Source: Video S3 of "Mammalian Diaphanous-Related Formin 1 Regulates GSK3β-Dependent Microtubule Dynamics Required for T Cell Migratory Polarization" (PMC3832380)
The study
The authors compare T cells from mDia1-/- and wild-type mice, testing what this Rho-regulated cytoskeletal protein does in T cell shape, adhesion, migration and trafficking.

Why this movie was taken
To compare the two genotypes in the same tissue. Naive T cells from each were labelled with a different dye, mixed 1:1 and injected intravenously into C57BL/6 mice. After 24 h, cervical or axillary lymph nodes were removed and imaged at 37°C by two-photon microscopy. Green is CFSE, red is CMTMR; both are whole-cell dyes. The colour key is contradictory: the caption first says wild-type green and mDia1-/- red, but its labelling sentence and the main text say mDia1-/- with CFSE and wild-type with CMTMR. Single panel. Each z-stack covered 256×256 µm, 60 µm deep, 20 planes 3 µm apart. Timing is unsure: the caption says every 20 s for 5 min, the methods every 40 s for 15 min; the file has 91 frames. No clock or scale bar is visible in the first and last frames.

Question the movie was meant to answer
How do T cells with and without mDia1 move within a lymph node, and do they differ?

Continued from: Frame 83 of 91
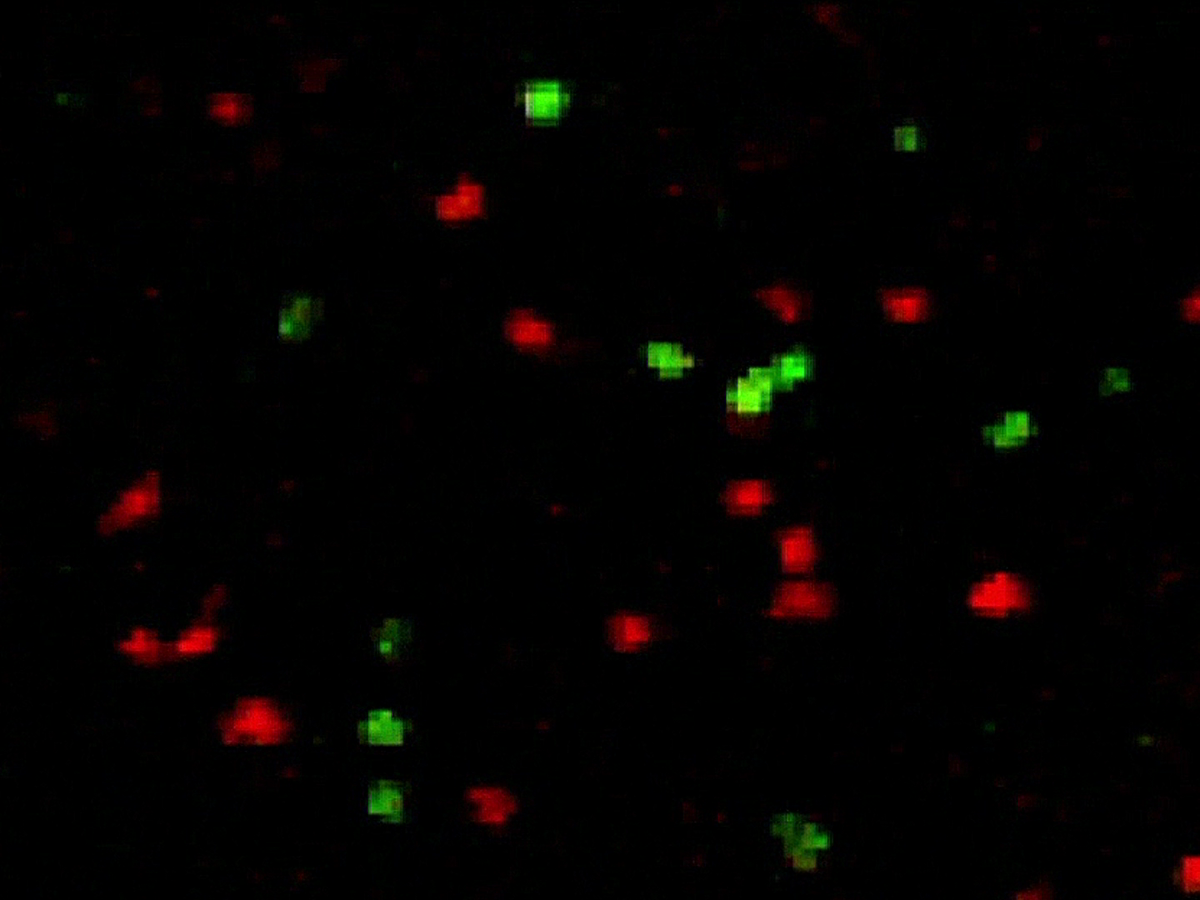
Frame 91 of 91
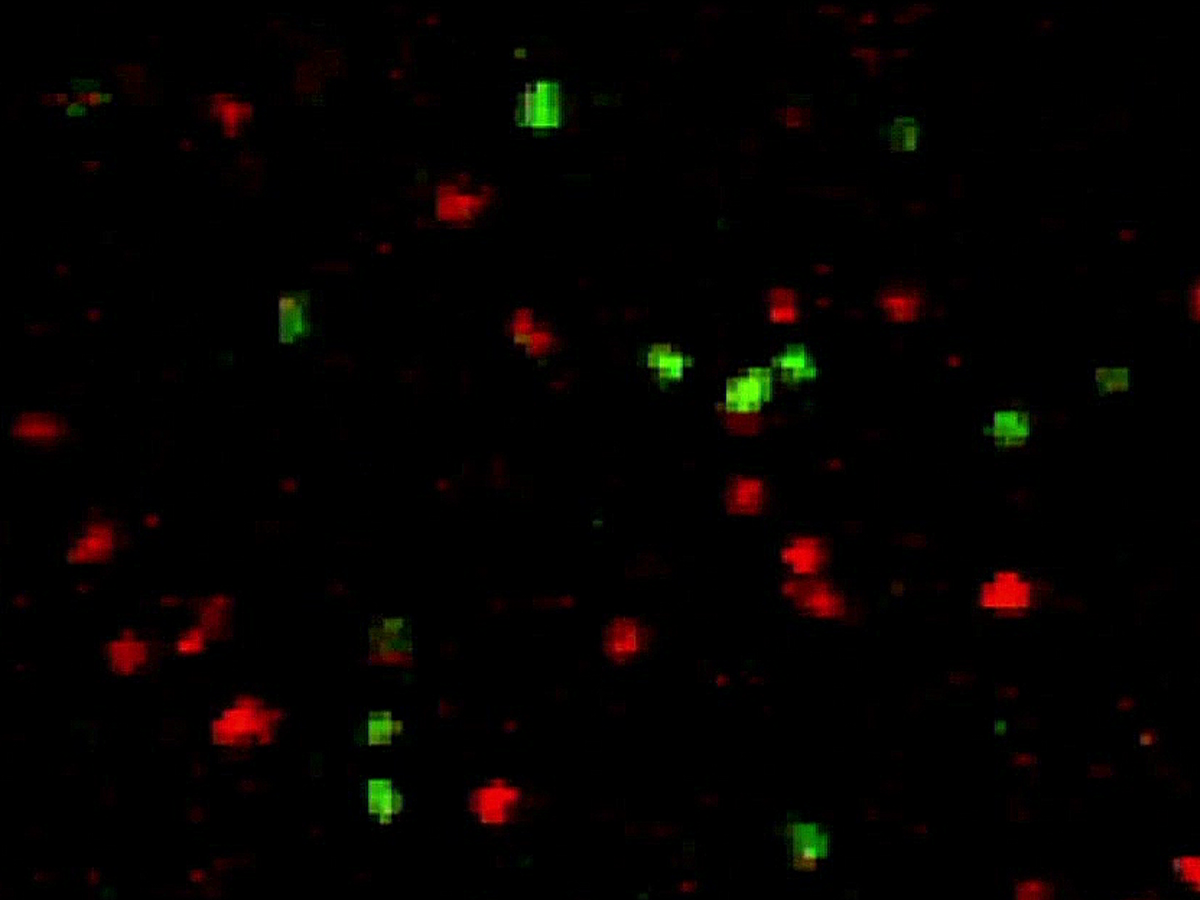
The left CMTMR runner takes one more step of a little over a cell length, still away from its start, and ends compact, so its polarity lasts to the end of the movie; its intermediate strand is again partly blended positions. The two CMTMR cells below centre stay in contact, the lower one turning its long axis with little travel. In the upper lower-left group, the link dims and the outer cell rounds up apart from the inner one, whose thin process broadens, supporting two cells. A far-left CMTMR cell brightens in place, probably by entering the imaged depth.

CFSE cells move a quarter length or less: the right-hand one rounds up and the lowest draws in its lobes.

Overall, sustained runs appear only in three CMTMR cells. Most other CMTMR cells end within about two lengths of where they started, as do the CFSE cells, several of which crept one and a half to two lengths. The larger CMTMR number also makes rare runners easier to catch. If CFSE marks mDia1 loss, as the main text says, these cells still change shape and creep but none commits to a long run, perhaps because they stabilise a front or contract the rear poorly. In other work, activated mDia1-deficient T cells in lymph nodes moved more slowly, turned more and arrested more than wild-type cells (PMC11486666). The reversed key would reverse my reading.

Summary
Naive T cells of both dyes move through a lymph node by repeating a cycle: actin probably extends a front, adhesion or friction gives traction, and myosin contraction brings up the rear. The clearest traveller is one CMTMR cell that starts left of centre, stretches and advances early (frames 1–15), pauses and turns (frames 16–35), then follows its own leading process below centre and ends in contact with another CMTMR cell. It covers about ten cell lengths over the whole movie. A second CMTMR runner, on the left, covers five to six lengths from frame 51 to 91, turning near frame 65; it is probably the cell that faded at upper left near frame 41. A third, at upper right, travels about three lengths from frame 41 and leaves the field by about frame 71. From frame 22 to 35 both populations mostly probe and turn. CFSE cells keep changing shape and take small steps, but four of them, including the one near the top and the one above centre, end one and a half to two lengths from where they began. Most other CMTMR cells do little more. A slow shift shared by both dyes, less than one cell length in all, adds to these small displacements but not materially to the runs. Only about 19 true time points underlie the 91 frames, and blends between them exaggerate some stretching.

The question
The movie answers it partly. Both populations can crawl and reshape, but sustained runs are seen only in CMTMR cells, three of about twenty tracked, against none of twelve CFSE cells; that contrast could arise by chance. Outside the runners, travel in the two populations overlaps. Frames 15 and 51–65 show CFSE cells moving too, so the difference is in degree. If CFSE marks mDia1-/- cells, as the main text says, loss of mDia1 goes with fewer long runs but not with an inability to deform or creep. This fits other work, in which activated mDia1-deficient T cells in lymph nodes moved more slowly, turned more and arrested more (PMC11486666). The reversed key would reverse the reading. Eighteen intervals would mean 6 min at 20 s or 12 min at 40 s, and neither matches the stated durations, so speeds are uncertain by about twofold. The movie also cannot tell a motility defect from an effect of dye or local position.

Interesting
First, the long runs are concentrated in a few cells instead of being shared evenly. CD8 T cells in uninflamed nodes have been described as a mixture of persistent runners and nearly paused, diffusive cells (PMC4334969), so mDia1 might set the chance of entering the running state instead of the speed of every cell. Confidence is low; hundreds of tracks with dyes swapped would test whether the runner fraction or runner speed changes.

Second, the initially central CFSE cell moves toward a smaller CFSE neighbour between frames 51 and 65, touches it and stays close to frame 91, with a third CFSE cell nearby. They may share a dendritic-cell or stromal stopping site, or simply be slow neighbours or overlap in depth. Confidence is low; labelling dendritic cells and reticular fibres and measuring contacts in three dimensions would help.

Third, CMTMR cells outnumber CFSE cells roughly 1.5–2 to one despite equal injection, so CFSE cells may enter or survive less well, or be retained less. Confidence is low from one field; flow cytometry of whole nodes, blood and spleen at several times, with dyes swapped and entry or exit blocked, would separate these.

